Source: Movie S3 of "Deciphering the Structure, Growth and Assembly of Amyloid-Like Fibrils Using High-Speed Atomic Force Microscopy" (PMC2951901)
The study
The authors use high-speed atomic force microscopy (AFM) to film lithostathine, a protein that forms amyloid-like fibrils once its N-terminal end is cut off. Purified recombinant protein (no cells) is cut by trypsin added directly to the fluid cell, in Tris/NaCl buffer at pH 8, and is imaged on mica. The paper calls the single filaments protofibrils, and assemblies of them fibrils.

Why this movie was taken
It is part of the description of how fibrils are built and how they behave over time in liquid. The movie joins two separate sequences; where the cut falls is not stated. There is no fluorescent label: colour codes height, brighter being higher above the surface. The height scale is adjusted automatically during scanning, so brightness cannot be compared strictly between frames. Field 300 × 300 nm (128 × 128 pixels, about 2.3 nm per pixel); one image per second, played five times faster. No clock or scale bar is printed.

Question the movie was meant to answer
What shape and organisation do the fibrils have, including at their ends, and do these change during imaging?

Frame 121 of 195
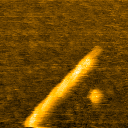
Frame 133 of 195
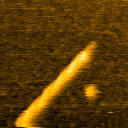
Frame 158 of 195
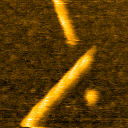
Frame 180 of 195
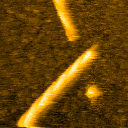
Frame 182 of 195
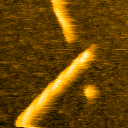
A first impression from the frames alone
A finished fibril arrives within about two images and is caught while still mobile. Bare mica at this site is replaced by about 110 nm of fibril: one image shows the upper stretch in place with displaced lines for the rest, and the next shows it smooth (about 143-144; bare in 139, present in 145). It then neither grows nor retreats. Lengthening at the 24 nm per second of the companion film could not produce it. A long fibril may have pivoted about a part already attached outside the field, or settled from solution. Either route adds surface coverage without subunit addition and could be mistaken for growth in slower imaging.

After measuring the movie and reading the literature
Ready-made fibril lands on mica within two images
In one event, a fibril at least about 109 nanometres long appears on a bare patch of mica over two consecutive one-second images, with its free end out of place in the first and still in the second, so it looks delivered ready-made and not grown there; the authors' movie legend already mentions it.

What cannot be tested comes first: this is one event, the fibril's far part lies outside the field, and the slow-scan direction is only inferred, so the route by which it arrived stays open.

Lithostathine fibrils lengthen fast, so it matters whether a fibril that turns up grew there or was delivered. In the second sequence of Movie S3 one (1 of 1) was, most probably, delivered. The mica beyond the old fibril's end is bare up to frame 143. In 144 about 50 nm of fibril lies at the top edge, with sideways-displaced pieces of fibril width below it. In 145 a smooth fibril of at least 109 nm occupies the site. Track intensity steps from -0.6 +/- 2.0 to +92 +/- 7 grey, and the end keeps its place in 50 of 51 later frames. The patch and old fibril do not jump.

The first reader's argument that growth is too slow fails: the paper allows 52 nm/s and this needs about 54. A better test is whether growing fibrils show displaced pieces. In Movie S1 they do not, in 2 of 2 cases (0-3 px per frame). The loose fibril of Movie S1 does, in 10 of 12 frames (up to 331 px), and stops once settled. Frame 144 gives 188 px. Displaced pieces therefore mark a loose fibril. They do not mark arrival alone: frames 156 and 175, after landing, give 48 and 23 px, so the fibril stayed somewhat loose or was tugged by the tip.

Whether it came to rest during frame 144 depends on scan direction. Drift favours bottom-first in 11 of 12 estimates, but only 6 exclude zero. If scanning was top-first, the tip dragged an end that had already landed. Swinging in from an attached part is favoured by the Movie S1 fibril, which wobbled at the edge before sweeping across, but this is analogy from one case. A push by the tip cannot be excluded.

The paper already knows the event: its legend reports 'the coating of one protofibril on mica', and its text discusses loose binding, sweeping and sliding. A review of amyloid-beta imaging counts fibrils by their time and length of first appearance.

One detail departs from the legend. The new fibril measures 20.1 nm, against 16.5 nm for one single protofibril and 22.9 nm for one helix, so it may be a paired filament. The paper's own spread for singles, 15.5 +/- 4.4 nm, does not exclude a single. The finding is real but ordinary, and its interest is low.

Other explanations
1) Fast elongation from the top edge (about 5%). For: the paper gives 27-52 nm/s and about 109 nm over two images is about 54 nm/s, with rows 0-20 (about 50 nm) in place in the first, so the first reader's rate argument does not exclude it; the paper also describes a blocked state, which would fit the later standstill. Against: full-width displaced pieces already at rows 21-51 of frame 144, absent in 2 of 2 growth controls, and the one growing fibril I tracked with drift correction advanced about 29-37 nm/s in its clean steps.
2) The tip dragged in a fibril lying nearby (about 20%, overlapping with the main account). For: row 22 is a single-line streak, row 24 has pieces at x 0-9 and x 42-51, disturbances recur at 156 and 175, and the authors say the tip sometimes sweeps fibrils away. It would still be preassembled. Not separable.
3) Stage jump, splice or display artefact (under 2%). Against: patch and old fibril continuous; the cut between sequences is at frame 85.
4) A strand released from the old helix (under 3%). Against: old fibril and its thin stub look unchanged across 143-145.

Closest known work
PMC2951901 (opened, the source): same event named in the Movie S3 legend; what is left is its timing, displaced lines and width. PMC7352471 (passages opened, review of high-speed AFM of amyloid-beta and amylin): species in solution adsorb and become visible, and its Figure 7 legend describes when fibril seeds appear in the field and their length at first appearance, so counting arrivals of preformed fibrils is established; different protein, and no single landing resolved within an image in the passages I read. PMC12203585 (passage opened, huntingtin): filaments form on and stay attached to seeds; not an arrival. PMC11476711 (abstract opening only): amyloid-beta 25-35 network forming on mica in seconds by epitaxy; growth, not landing.

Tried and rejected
Speed as proof against growth: fails, since the paper's upper rate nearly reaches 109 nm in two images. Growth: rejected on the displaced-pixel test with 2 growth controls and 1 arrival control. Stage jump or splice: rejected by tracking. My earlier sampled count of displaced pixels missed frame 156; the full count replaces it. First width measurement failed with NaN and was redone with a near-vertical control. Tip steps in Movie S1 to frames 40 and 42 (12.7 and 3.6 nm) were shortened by a stage move or the mask edge and contact with the other fibril, so they are not used as rates. Seven literature searches found no separate report of this lithostathine event.

